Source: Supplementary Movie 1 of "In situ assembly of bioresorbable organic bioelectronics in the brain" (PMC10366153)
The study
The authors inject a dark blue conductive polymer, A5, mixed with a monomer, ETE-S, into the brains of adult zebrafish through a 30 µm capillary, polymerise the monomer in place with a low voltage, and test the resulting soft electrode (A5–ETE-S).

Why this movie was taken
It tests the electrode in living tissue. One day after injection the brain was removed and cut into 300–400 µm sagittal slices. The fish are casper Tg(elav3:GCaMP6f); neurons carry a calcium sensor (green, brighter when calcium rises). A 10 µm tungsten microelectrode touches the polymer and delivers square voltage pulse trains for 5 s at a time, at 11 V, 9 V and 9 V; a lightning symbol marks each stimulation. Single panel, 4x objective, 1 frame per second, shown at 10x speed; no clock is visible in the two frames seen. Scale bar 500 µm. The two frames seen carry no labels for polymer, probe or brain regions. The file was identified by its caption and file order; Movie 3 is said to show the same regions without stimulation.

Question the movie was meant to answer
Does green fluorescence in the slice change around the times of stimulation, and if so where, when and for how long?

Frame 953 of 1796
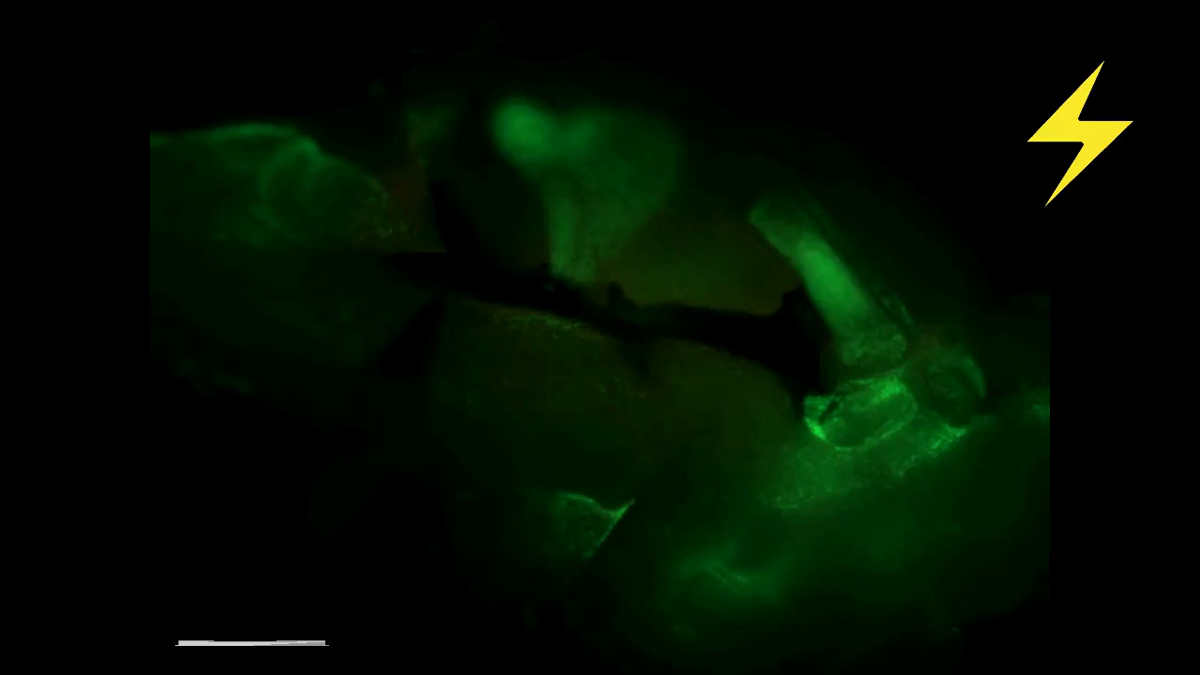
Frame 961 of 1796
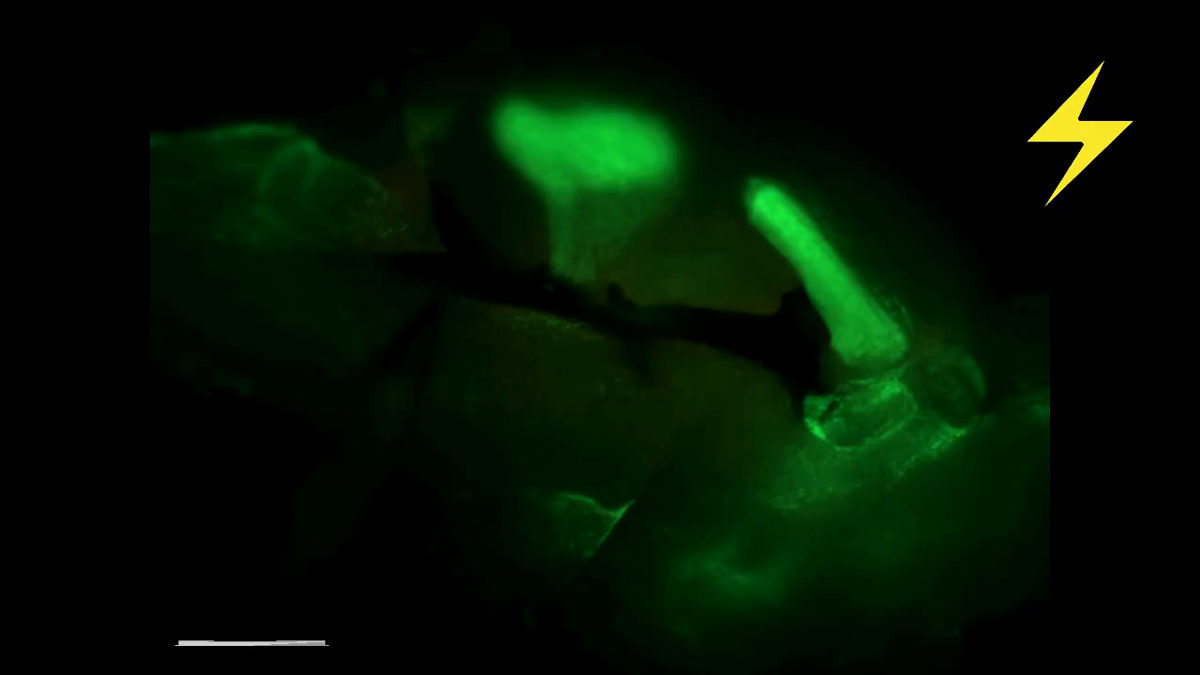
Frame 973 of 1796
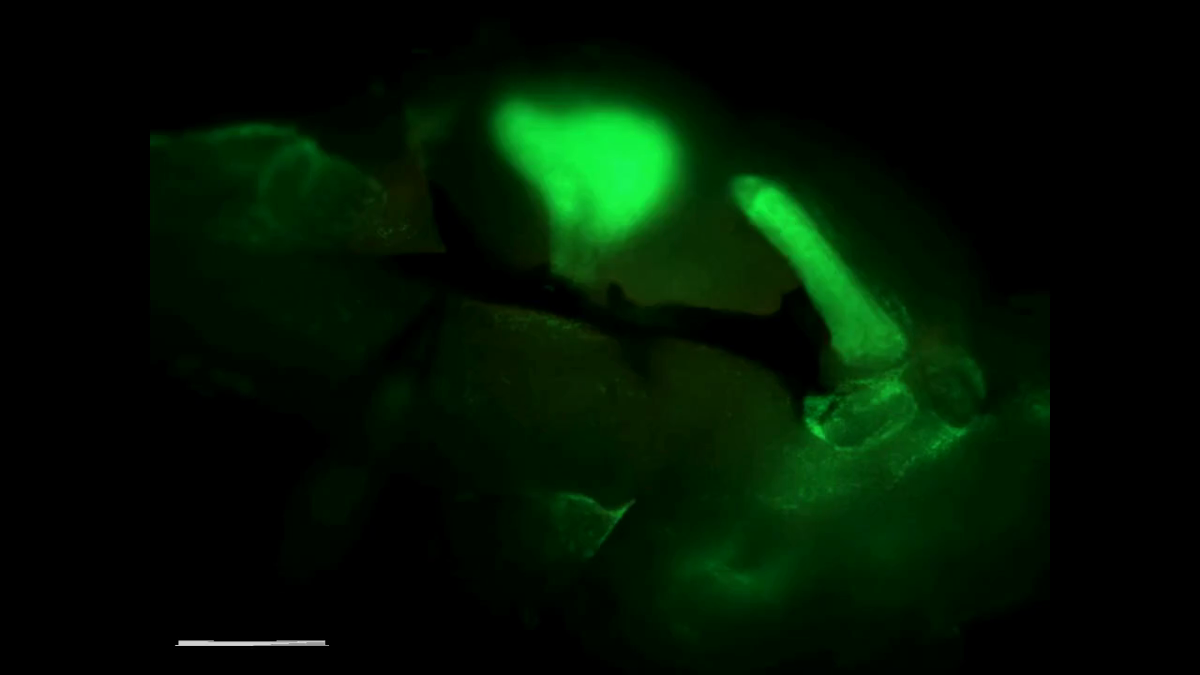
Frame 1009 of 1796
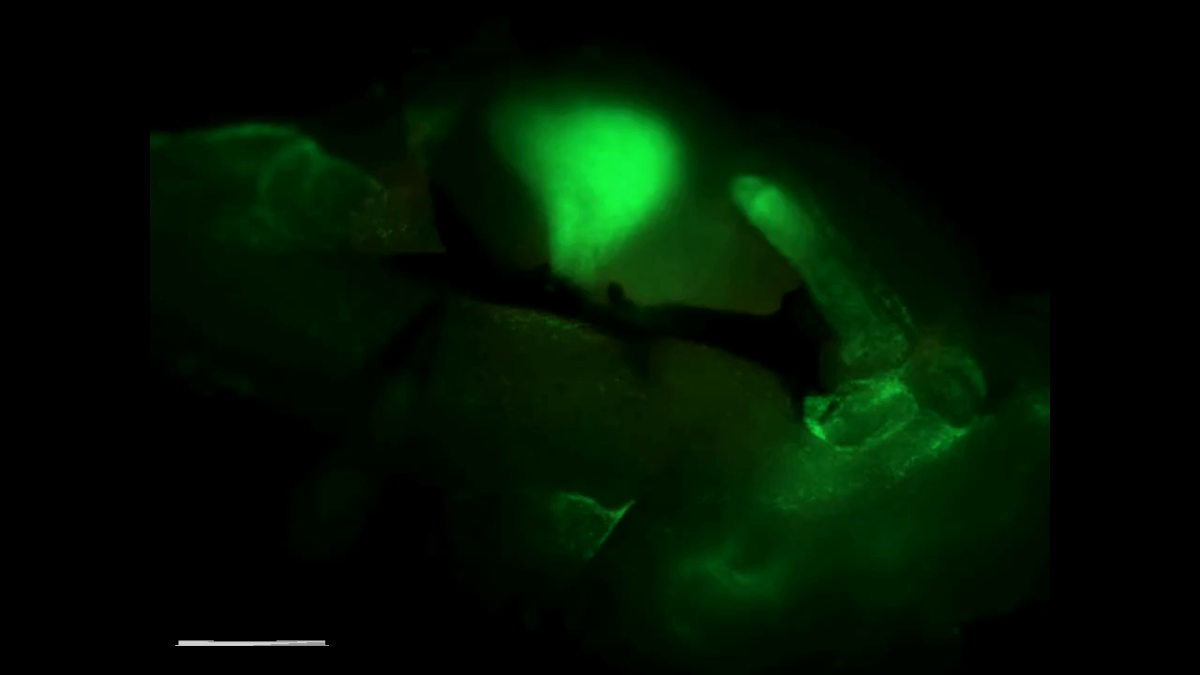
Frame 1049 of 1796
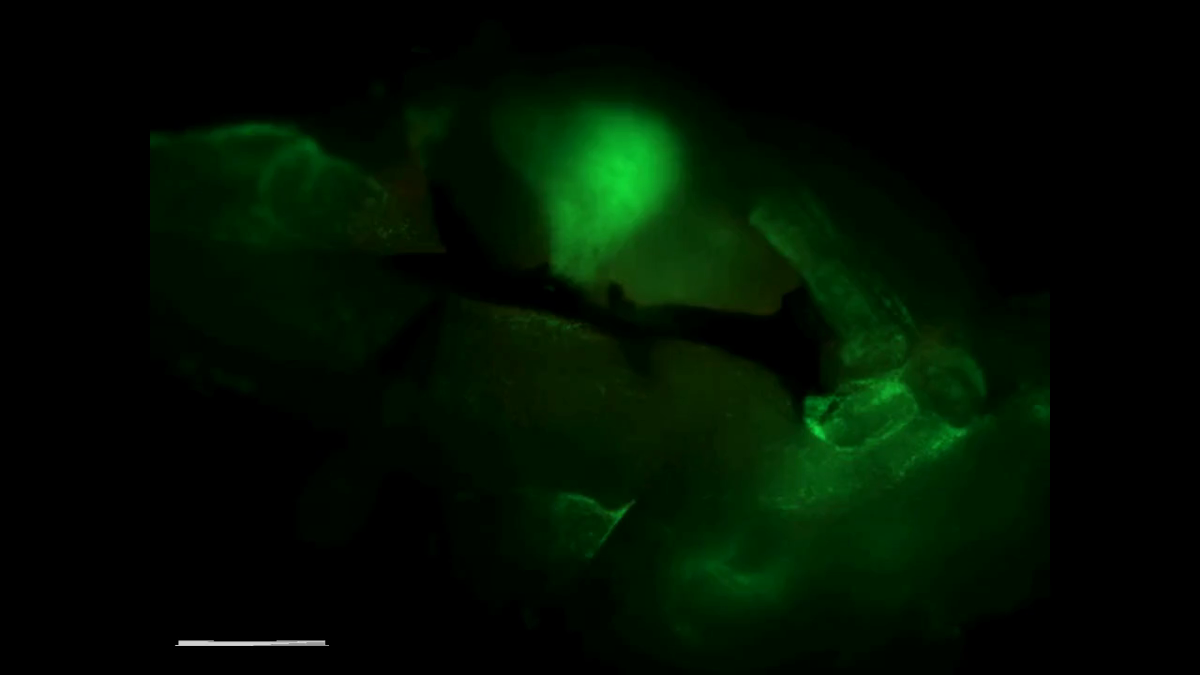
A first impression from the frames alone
The fan may hold two compartments: the fast second wave pauses, the third wave stops and the lasting glow begins near the same border. At frame 961 the second wave has lit the whole upper fan and ends below at a fairly sharp transverse edge, with the lower body near rest. It then moves down slowly through 971-1009. At frames 1482-1497 the third wave ends at a similar level and goes no further. The territory that keeps a raised GCaMP signal from about 1124 to the end lies largely below that level. The notes explain the third failure by refractoriness of calcium-loaded lower cells. The second wave slowed at about the same place before that load existed, so a standing anatomical or excitability border is an alternative (inference). It could be a lobule fold, a change of cell layer or a change in potassium clearance. The border may be crossed only when enough upper cells are strongly active together.

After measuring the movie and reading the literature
Third cerebellar wave stops where second passed freely
In a stimulated zebrafish cerebellum slice, the third calcium wave halts partway through tissue that the second wave had crossed without slowing, so a fixed wall at that line is unlikely, but why the third wave stops is untested.

Tests missing first: no movie gives long rests, graded stimuli or stimulation from the stem side, so the cause of the stop is untested. One count also goes against a simple refractory account: the first stimulus here, the strongest at 11 V, lit only 18% of the fan with no earlier wave in the movie.

The fan is the corpus cerebelli (Fig. 5). The first reader proposed a standing border at which the second wave pauses, the third stops and the lasting glow begins. Two parts hold. The third wave stops: its lower edge slows, rests at about y171-185 and recedes, after covering 65% of the fan. The glow left by the second wave begins 26 ± 18 µm from that line, although it is a mid-fan patch and leaves out the stem.

The key part fails. The second wave's edge moves from y164 to 189, 220 and 232 in four successive seconds. The sharp edge at frame 961 is a snapshot of a front moving at about 50-170 µm/s; it slows 90-190 µm deeper. In Movie 2, another fish, the first wave also passes straight through the line at which a later wave stalls, x513-514. So 0 of 2 full waves pause at the later stop line, within one-second sampling.

In both fish with a full wave (2 of 2) a later wave covered less, 65% and 70%. Over six stimuli the fan filled fully twice, to 65-70% twice, to 18% once and not at all once. I still favour history-dependent failure of a slower, weaker wave, at about 45%. Residual calcium is not a necessary cause: fish 2's inner zone was near rest before its partial wave, and in Movie 1 depth predicts failure better than glow does. A standing outer/inner difference that only weak waves reveal (30%) gains from the weak Movie 3 wave and the outer PTZ band; plain run-down (18%) gains from the graded responses.

The paper reports that signals shrink in intensity and extent with repetition, but not the stop line, the fronts or the glow; it says activity returns to baseline. The nearest opened paper, PMC3882242, models a later cortical wave bypassing slowly recovering tissue. What remains is the same kind of pattern in two fish cerebellum slices. I claim nothing wider.

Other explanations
1. Standing outer/inner difference in excitability that only weak waves reveal: about 0.30. For: later waves stop at 65-70% in 2 of 2 fish; fish 2 stops with little residual; Movie 3's weak wave has a lower half-edge at y176-193 and stays mostly outer; PTZ in Fig. S4 lights mainly an outer band. Against: 2 of 2 full waves cross the line without pausing; Movie 3's late signal broadens downward; most of this evidence follows repeated stimulation.
2. Plain run-down or smaller effective stimulus, the wave dying with distance: about 0.18. For: 6 stimuli give a graded range of 0 to 100%; wave 1 dies with no prior wave recorded; the paper reports general loss of intensity and extent. Against: the wave-3 edge is nearly parallel over about 330 µm and lies on the glow's upper edge.
3. Fixed border at which even strong waves pause, as first written: about 0.04. Its own refuter (crossing without slowing) is met in 2 of 2 full waves, within 1-s sampling.
4. Artefact (blur, scaling, drift): about 0.03. Blur softens edges, but the wave ratio falls from 0.62 to 0.08 between y170 and y200 with small drift.
Spreading depolarization or seizure-like recruitment cannot be told from calcium alone.

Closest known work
Nearest opened paper: PMC3882242, a model of cortical spreading depression in which the first wave crosses everything and the next bypasses a slowly recovering area. Same: a later wave fails where an earlier one passed. Differs: model, cortex, potassium. Left as new: the pattern seen in fish corpus cerebelli slices (2 fish), without visible residual calcium in one.
PMC7393358 (opened): recurrent cortical spreading depolarizations vary with refractoriness, cytoarchitecture and repetition; mouse, blood flow, direction rather than depth.
PMC10366153 (source, opened): general loss of signal extent.
Not opened, abstracts only: PMC6424556 (PTZ seizures in larval zebrafish), PMC10216013 (spread in mouse cerebellar slices), PMC10174242 (regions of larval Purkinje cells).
Searches for spreading depression in zebrafish or fish cerebellum gave no direct match in the open collection.

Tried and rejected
Pause at 961: rejected. Residual calcium as necessary cause: not supported. Refractoriness as the only cause: weakened by the small first wave (18%) and by Movie 2's silent second stimulus followed by a 70% third. Resting-brightness step at the stop: smooth in Movie 1; in fish 2 a rise 15-20 px from the stop, suggestive only. Drift, saturation and repeated frames checked. Scale of 4.03 µm/px in a check was wrong and replaced. Movie 3 could not be registered. The lightning symbol lasts 8-9 acquired seconds, not 5, so stimulus end is uncertain. Not possible here: long rests, graded or stem-side stimulation, counterstain, current records.

